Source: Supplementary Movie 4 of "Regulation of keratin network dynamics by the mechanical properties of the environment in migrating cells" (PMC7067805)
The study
The authors film single primary human epidermal keratinocytes (from neonatal foreskin) migrating spontaneously on different surfaces, and use image analysis to measure how the keratin filament network moves inside the cell and how this relates to migration, the cell's surroundings and the actin cytoskeleton.

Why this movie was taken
It is an example of the two-colour recordings made to compare keratin and actin in the same cell. One keratinocyte, sparsely seeded on fibronectin-coated glass, was transiently co-transfected with K5-YFP (keratin 5, labels the keratin network; shown in green) and LifeAct-RFP (labels actin filaments; shown in red). Single panel, both channels superimposed. Live confocal imaging, 63x objective, 2 images per min; the printed clock runs from 0.0 to 29.5 min (60 frames). Scale bar 10 µm. The colour assignment is inferred from the reporter names; the movie legend does not spell it out.

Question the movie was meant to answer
How are keratin and actin distributed in a migrating keratinocyte, and how do the movements of the two compare in speed, direction and location over time?

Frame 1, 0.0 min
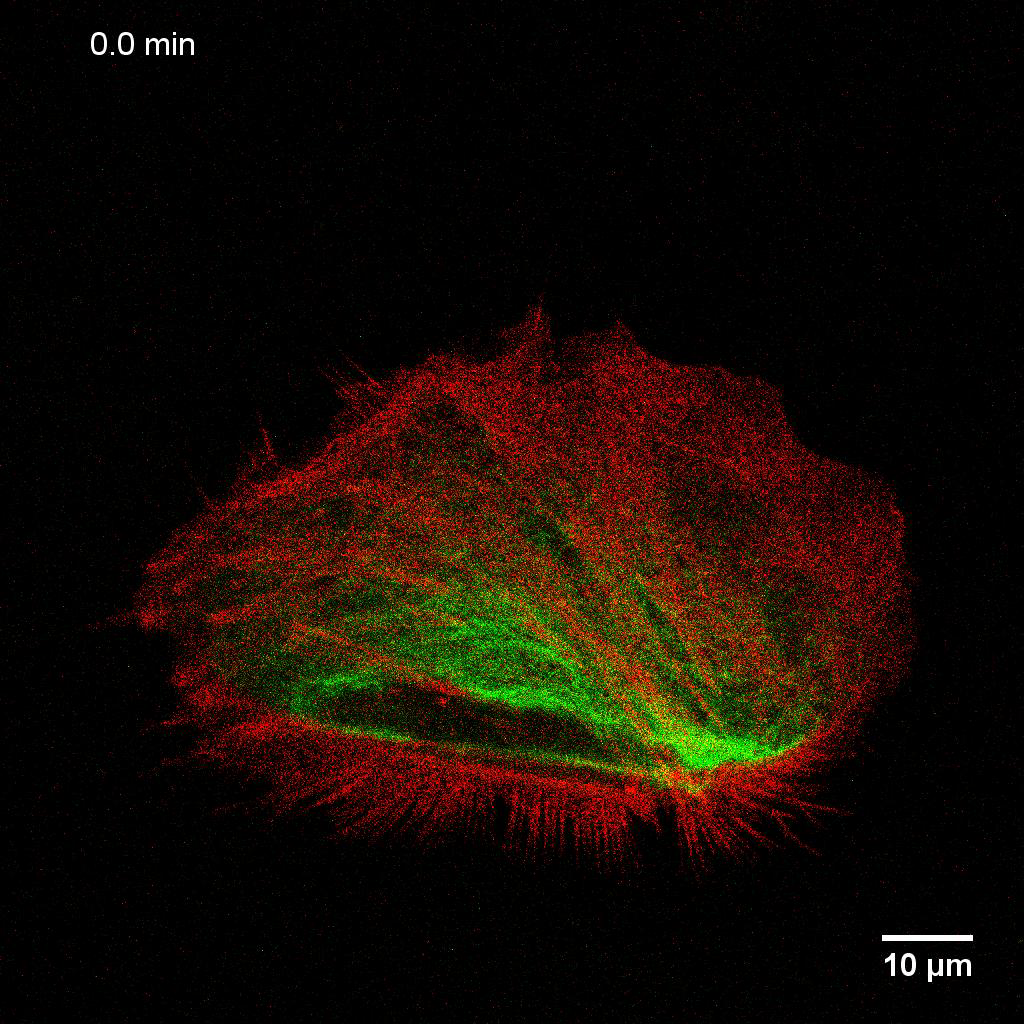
A single keratinocyte on fibronectin carries two filament systems with different mechanics. Actin, reported by LifeAct-RFP, assembles and treadmills; at a leading edge its polymerisation pushes the membrane forward, while myosin-driven contraction of its bundles pulls on adhesions and retracts the rear. Keratin, reported by K5-YFP, forms a flexible, non-polar network with no known motor that walks along it. In other epithelial cells, keratin particles form near the periphery, drift inward and join the network, and this transport depends partly on actin. The movie asks whether keratin follows actin flow, lags behind it or moves separately.

The cell is already asymmetric. Actin fills a broad, thin lamella with a fairly smooth margin on one long side, whereas the opposite side carries a fringe of actin spikes, probably retraction fibres still anchored to fibronectin. This suggests a front and a rear, though one frame cannot prove direction. Keratin is sparse in the lamella and concentrated toward the presumed rear, with its densest mass in one rear corner where oblique actin bundles converge. A thin keratin strand runs along the rear actin band, and between it and the main network lies a narrow keratin-poor gap, over 30 µm long but only about 7 µm wide. That is too long and thin to be a nucleus; it is more likely an opening in the network where the rear strand has parted from it. In another K5-YFP keratinocyte of the same study, the nucleus, about 20 µm long, lies inside the keratin-rich zone just ahead of the rear edge, and this cell's nucleus may sit there too, above the imaged plane. The outermost rim is essentially keratin-free.

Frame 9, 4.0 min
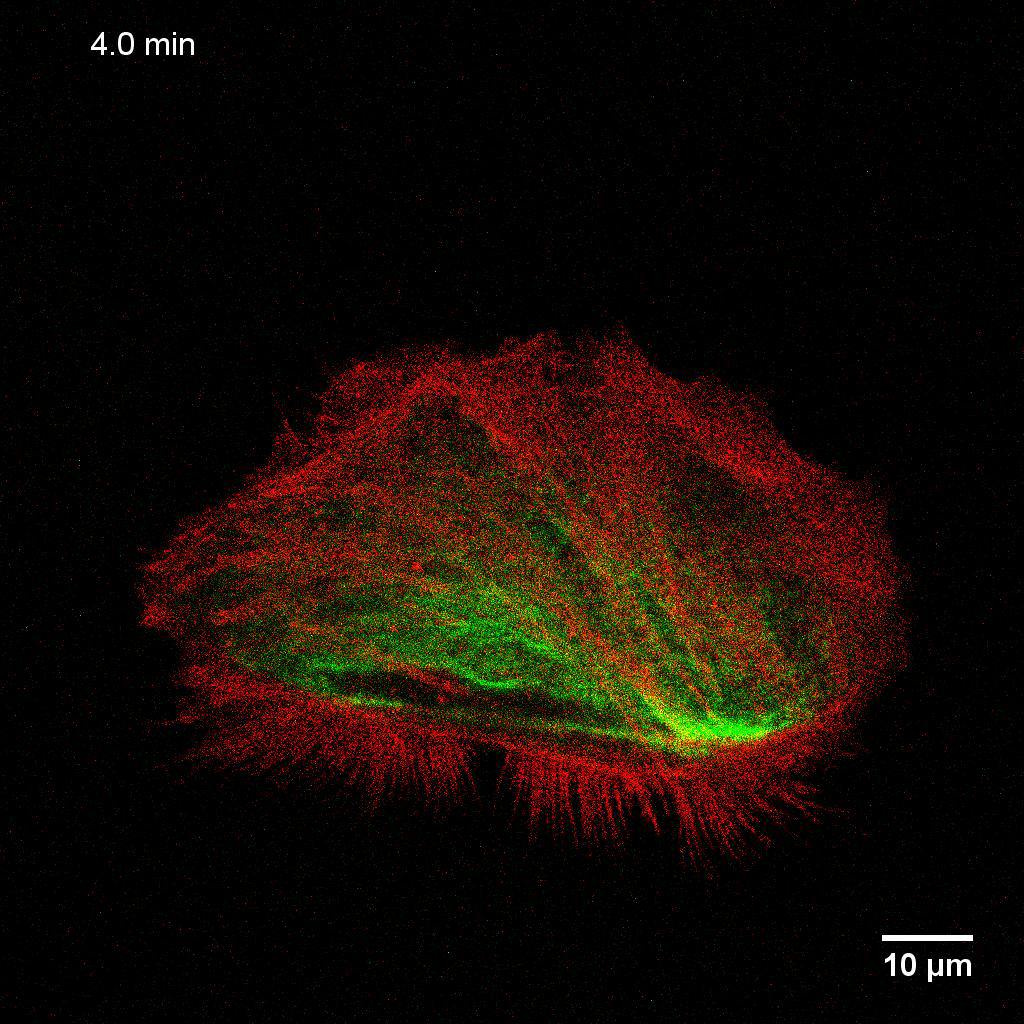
The cell is pulling its rear inward faster than its front gains ground, so its spread area shrinks by about 6%. The rear actin band and the keratin strand beside it advance together by about 3 µm along most of the rear. The fringe behaves differently at its two ends: below the dense keratin corner most spike tips hold within about 1 µm, supporting the retraction-fibre reading and the proposed polarity, whereas along the rest of the fringe the tips retract by 3–4 µm with the band and a cleft opens between the two groups. In keratinocytes of this type, the rear contracts through actomyosin flow [PMC10881163], so myosin probably drives this, though it is not labelled here.

Keratin moves with the rear actin: the dense corner mass and the actin band just behind it both advance about 2 µm, and the keratin flattens as its lower edge is drawn in. Keratin on the lamellar side of the gap moves less than 1 µm, so the gap narrows because its rear strand is pulled toward the network.

At the front, actin fills in between spikes along one shoulder, probably as new lamellipodium, but the opposite shoulder slips back by 1–4 µm and a denser actin band appears behind it, suggesting local retraction. The interior bundles stay where they are, so keratin motion is regional.

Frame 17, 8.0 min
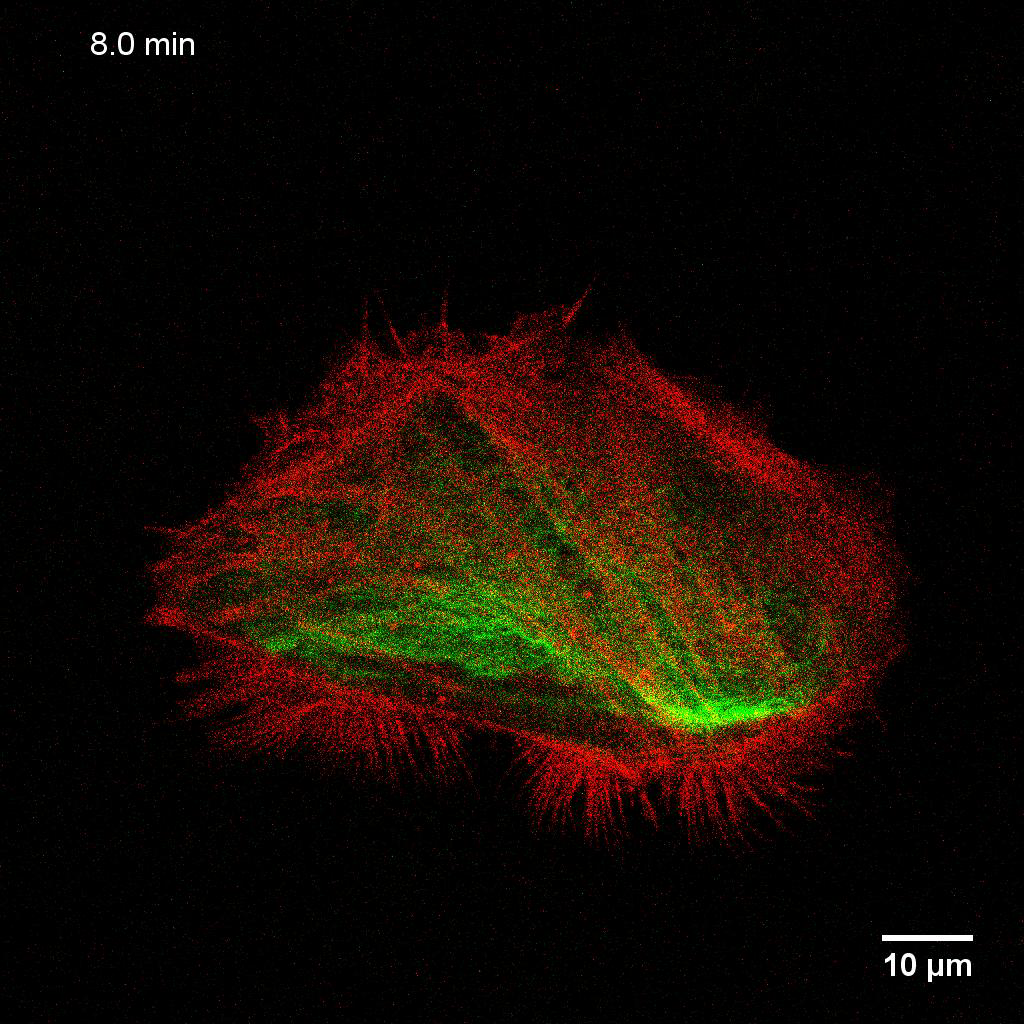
The cell now begins releasing its rear anchors while exploring at the front. The longest retraction fibres shorten by about 2–3 µm and the cleft in the fringe widens, probably as contraction detaches some tips from fibronectin. At the front, the central margin and one shoulder gain a little ground and send out thin actin spikes, probably filopodia. The opposite shoulder slips back another 2 µm or so at its middle, bringing the margin almost onto its dense actin band, which brightens.

At the rear corner the actin band becomes double. Its inner part keeps moving with the dense keratin, 2.8 µm against 2.1 µm, but dims by about a third, while a second band strengthens about 3 µm farther back, at the base of the retraction fibres. Keratin is therefore not leaving stationary actin behind: the arc beside it travels along and seems to dissolve as actin is rebuilt closer to the anchored fringe. A widening keratin-poor gap separates the keratin from the newer band.

The keratin strand along the rear fades as it draws up against the main network and the gap it enclosed closes, as expected of an opening in the network. The interior actin bundles stay in place. Keratin in the middle of the cell becomes denser without shifting position.

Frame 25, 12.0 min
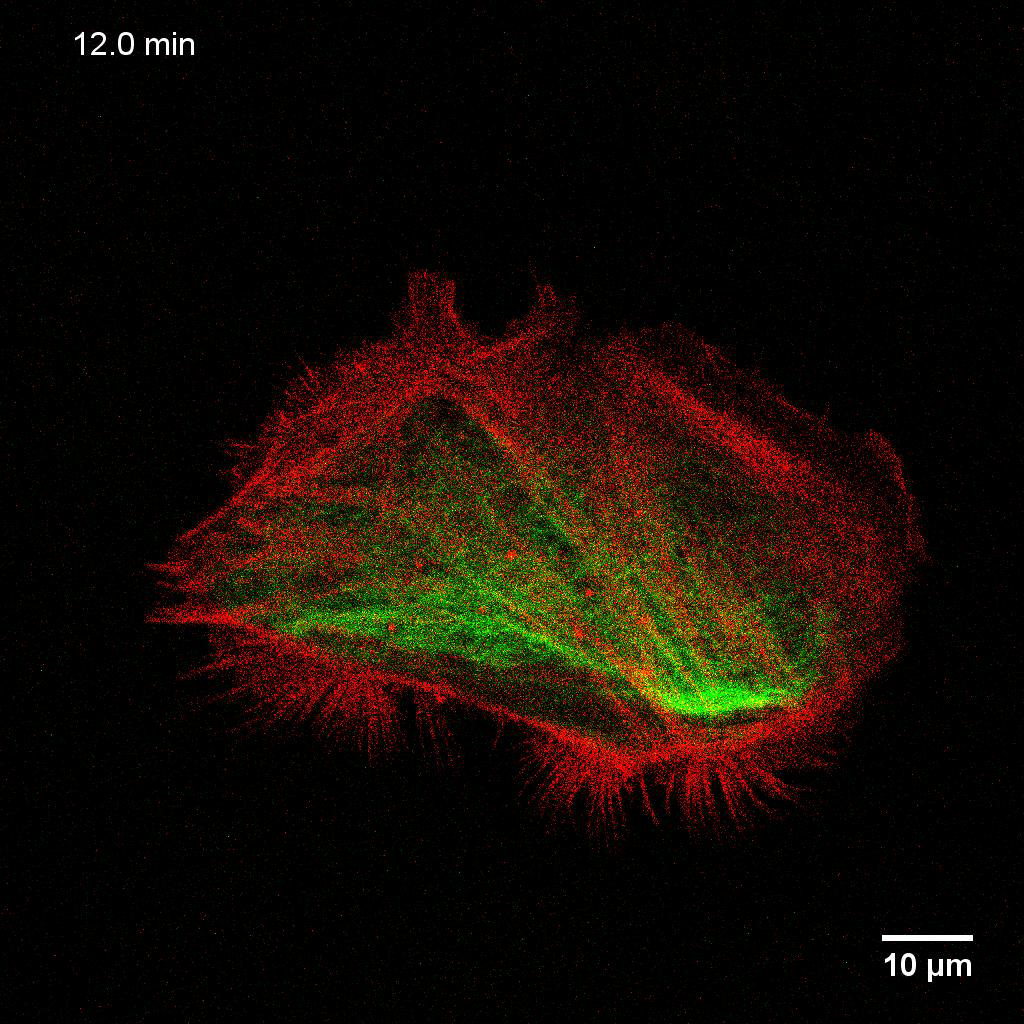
The front has switched from probing to sheet-like protrusion, and the actin sheet runs ahead of keratin. At the central margin, the slender spikes give way to two broader projections with actin between their edges, consistent with branched-actin growth filling in between filopodia. The shoulder that had been slipping back restarts: a thin lamella gains roughly 4–6 µm and extends beyond the dense actin band, which moves only 1–2 µm. The new margin briefly carries bright curved rims, probably ruffles. The band may act as an anchored arc behind the growing edge. On the opposite flank the margin straightens along an actin bundle, suggesting tension.

At the rear, the fringe base beside the cleft recedes another 2 µm or so, leaving a few isolated fibres. At the dense corner the older inner arc has nearly dissolved, and the newer band behind it is now the main rear arc. This arc and the dense keratin each advance about 1 µm, so the gap between them stays near 3 µm. A faint keratin strand has appeared in that gap, just inside the new arc, so keratin is building or being gathered beside the fresh actin. The rear keratin margin tightens into a smoother, denser edge, probably pulled taut or compacted; toward the trailing end it advances about 2.5 µm.

No keratin visibly enters the new lamella, but the keratin-rich region behind it keeps gaining density.

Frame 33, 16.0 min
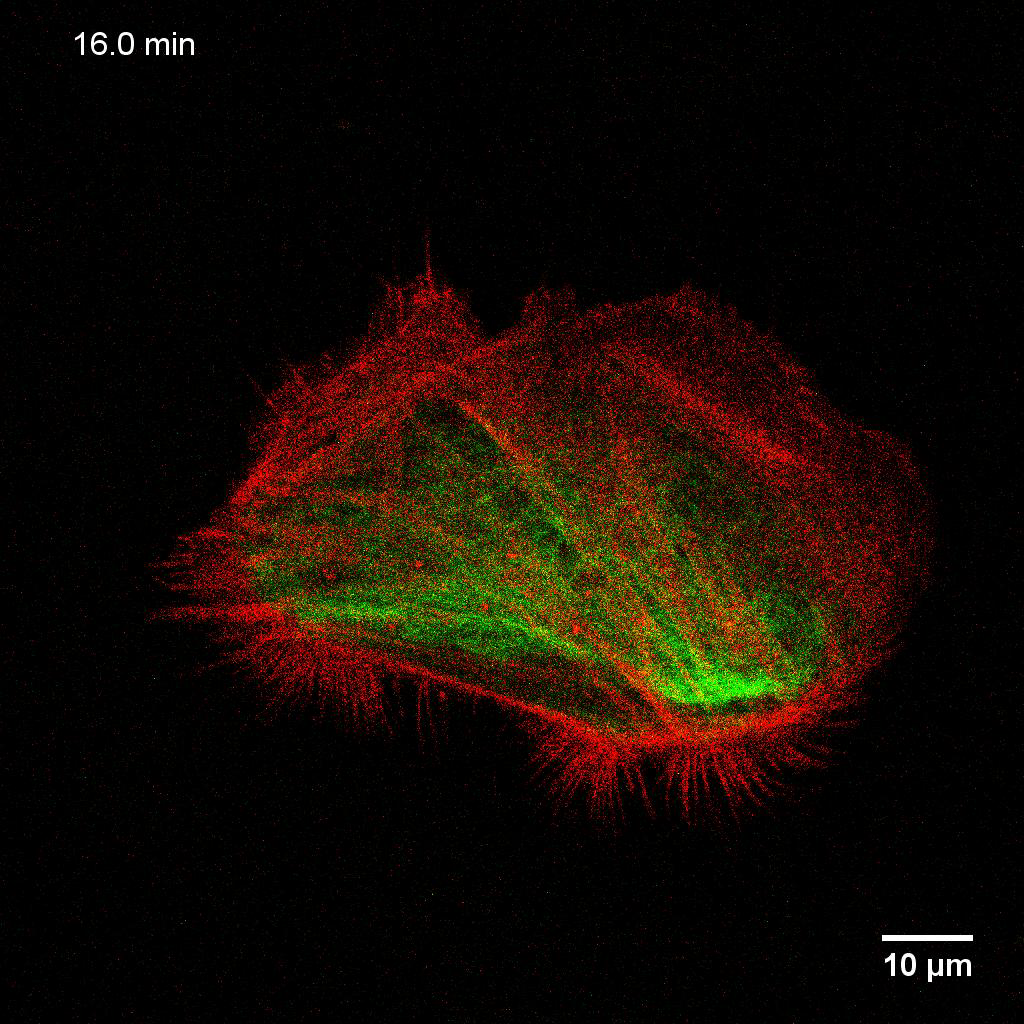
The cell is consolidating its front while the rear contracts. The sheet beyond the dense actin band gains another 3–5 µm along the central shoulder. The two central projections widen at their bases, and one carries a thin, flickering spike, probably a filopodium. The band barely shifts, supporting its reading as an anchored arc, and keratin still does not enter the new lamella.

The rear arc behind the dense keratin corner sharpens, probably as myosin tightens it, and advances 1–1.5 µm. The dense keratin advances by about the same, so the gap holds near 3 µm. The thin keratin strand just inside the arc brightens and moves with it at the same pace, which suggests that this keratin is coupled to the new actin. Fringe tips also pull in by 2–4 µm, suggesting detachment.

On the trailing flank, the straight margin retracts about 5 µm and the keratin tip withdraws with it, leaving anchored actin spikes behind. Interior bundles and keratin tracks hardly move, so transport remains mostly peripheral, even though keratin in the middle of the cell has become about twice as dense as at the start.

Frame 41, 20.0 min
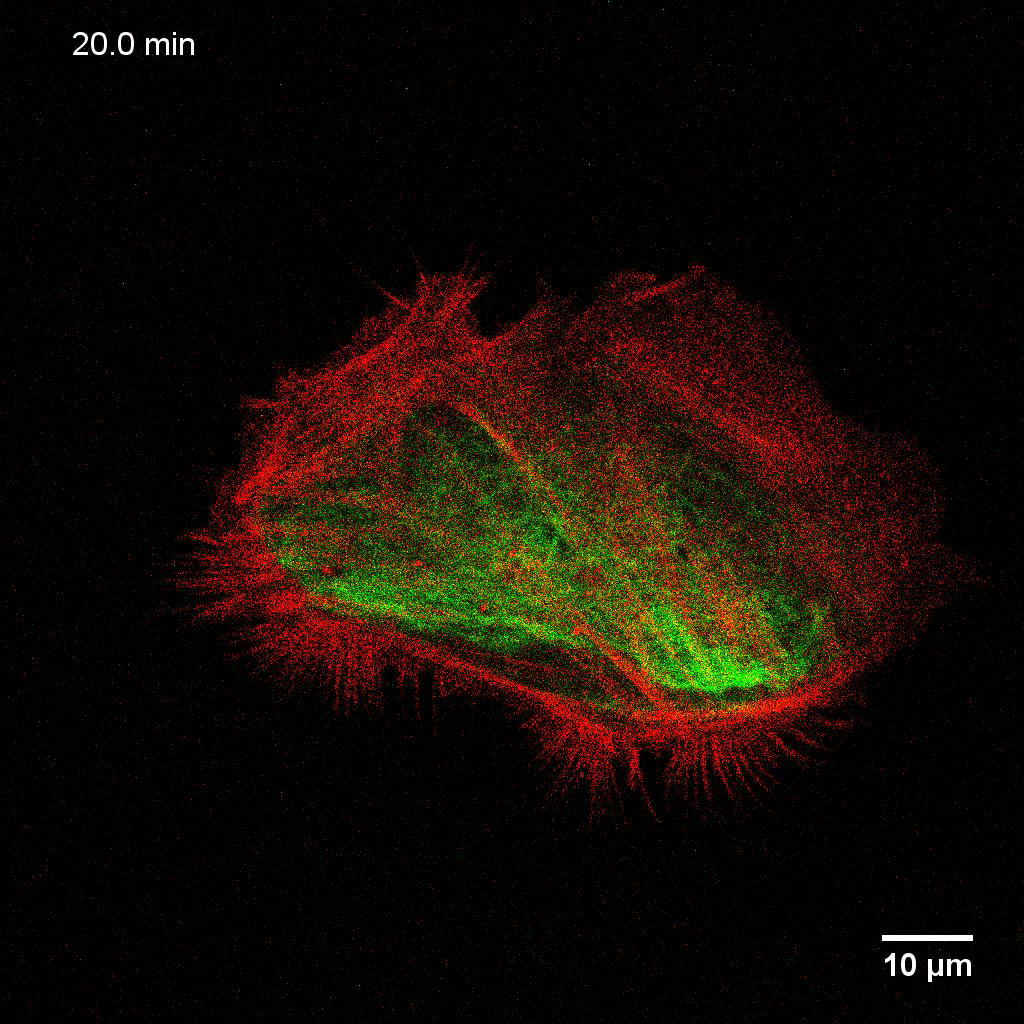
The cell's protrusion is shifting toward the flank near the dense keratin corner, while the opposite flank keeps trailing, so its path now looks oblique rather than simply away from the rear fringe. Along the advancing flank, actin first pushes out a brief, bright-rimmed bulge, then a pointed lamella nearer the rear corner, reaching about 5 µm beyond the old margin. Keratin's edge behind it stays put. The dense actin band becomes more diffuse toward its central end, perhaps because the arc is being remodelled.

At the rear, the actin arc advances nearly 2 µm and the dense keratin about 1 µm, so actin now moves faster and begins to narrow the gap; the thin keratin strand inside the arc is carried along. The dense keratin loosens into separate strands, through relaxed compaction or a change in focal depth. On the trailing flank, keratin withdraws about 2–3 µm into a smooth, curved edge as the fringe base pulls in, suggesting coupled contraction. The main interior oblique bundle barely moves.

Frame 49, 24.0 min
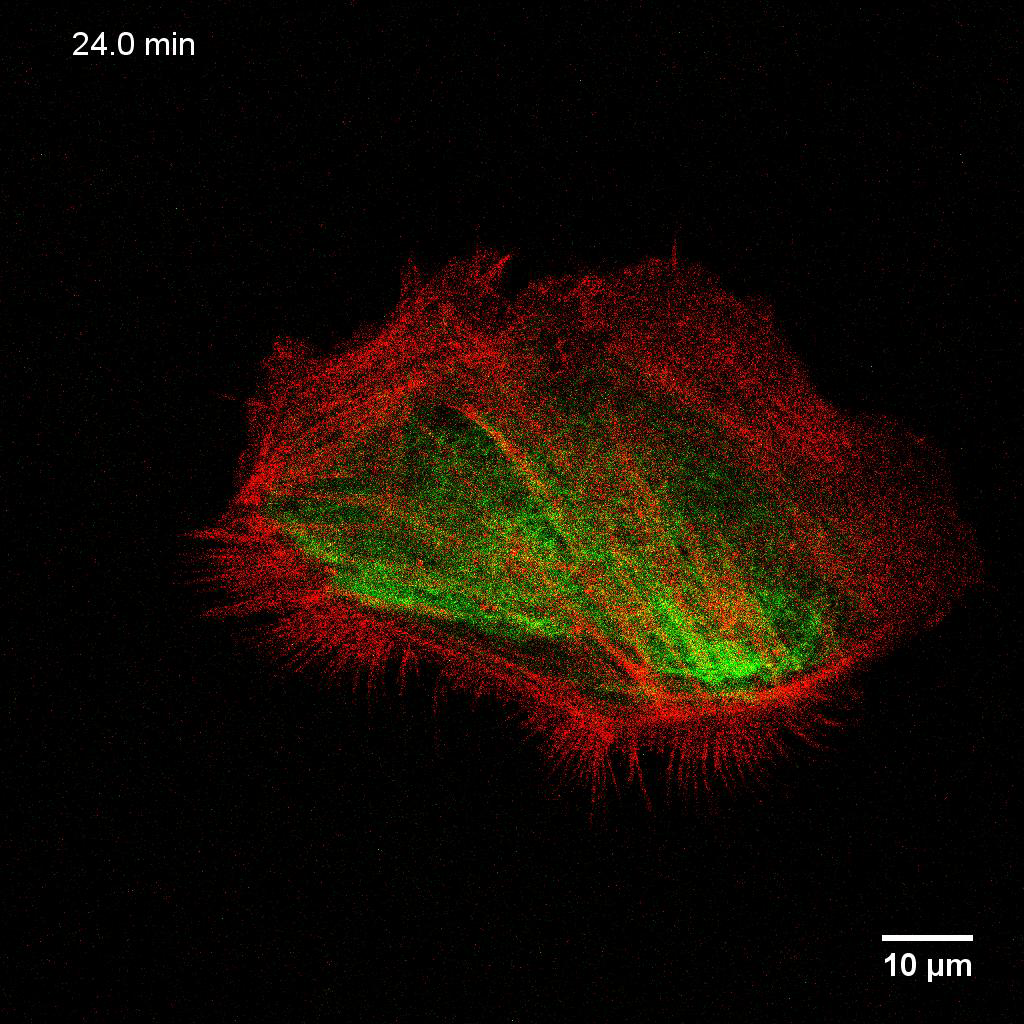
The cell is turning its separate projections into a more continuous leading edge. Actin fills about 4 µm of the notch between the two central projections, and the pointed lamella on the advancing flank broadens into a rounded sheet while its tip barely advances. Branched-actin growth probably spreads sideways from the earlier outgrowths. The forward part of the opposite flank also pushes out a small lobe of about 3 µm, so my description of that whole flank as trailing was too broad: protrusion there resumes beside a rear portion that still retracts.

Keratin stays behind these newest sheets, but a faint, elongated wisp of it now points toward the filling notch and ends about 4 µm short of the margin. Keratin's margin nearest the trailing fringe withdraws about 2–3 µm and loses a lower patch as the fringe shortens, consistent with contraction drawing both networks inward. At the dense corner the rear actin arc advances about 2 µm and the dense keratin about 1 µm, so actin continues to close the gap. The main oblique bundle remains fixed, while keratin beside it creeps slowly past it toward the front, by about 0.3 µm in 4 min.

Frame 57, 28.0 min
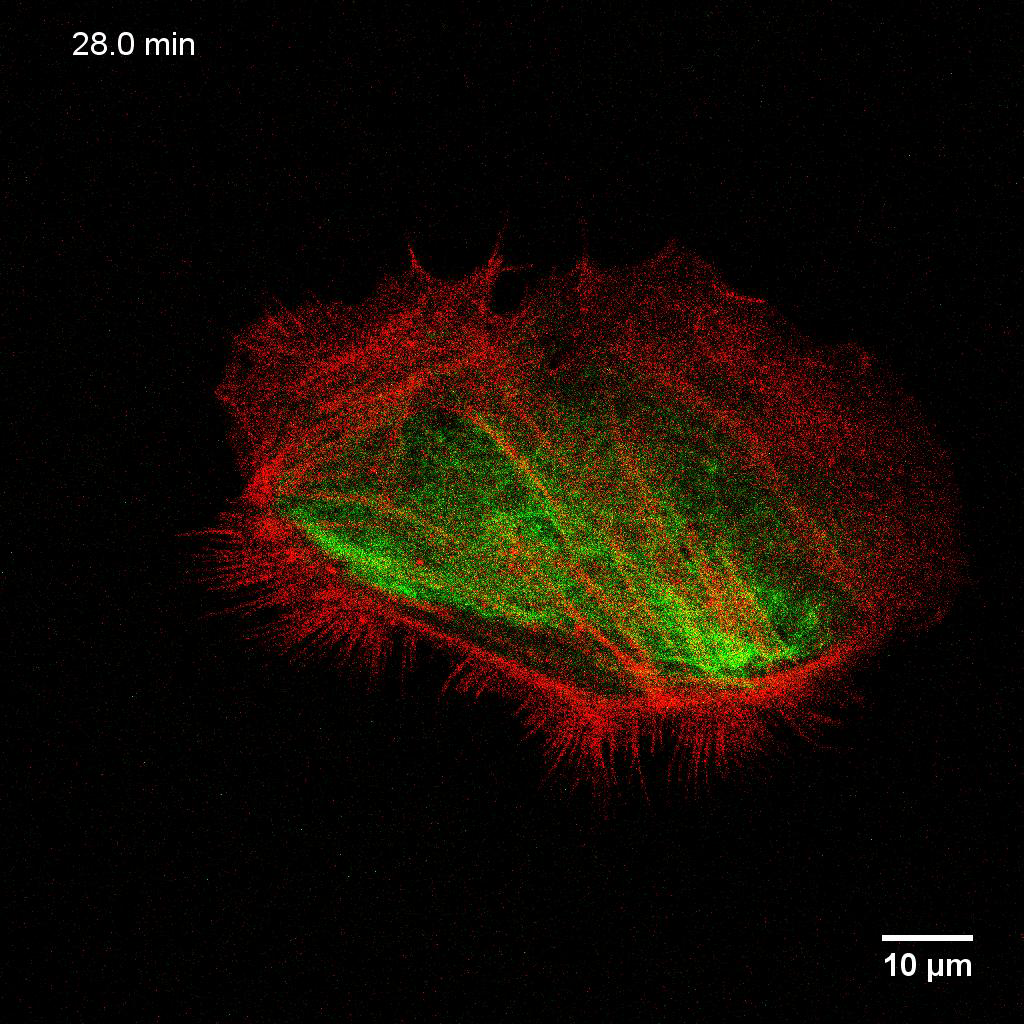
The cell is remodelling its front, extending on both flanks while its centre pulls back. On the flank that earlier trailed, actin enlarges the small lobe into a sheet about 4–5 µm farther out. On the opposite flank, it fills the notch beside the rounded sheet, while that sheet's outer tip slips back about 2 µm, making the edge smoother. Between the central projections the margin recedes slightly, leaving thin spikes and an actin-poor gap, probably where attachment failed or two protrusions bridged a notch incompletely.

Keratin enters none of these sheets, yet the keratin-rich zone behind them extends forward by 1–4 µm along the whole front. It does so by gaining density in place rather than by visibly sliding. Keratin's stepped rear margin beside the trailing fringe moves about 2 µm inward and becomes a smooth, dense arc, probably compacted or tensed by contraction. Several fringe tips hold their positions.

At the dense corner, the rear actin arc and keratin each advance about 1.5 µm; the thin strand ahead of the arc has almost merged with the dense keratin, so the gap nearly closes. The main oblique bundle remains fixed. Keratin thus shares inward motion at the rear and trails actin's rapid protrusion at a distance, rather than taking part in it.

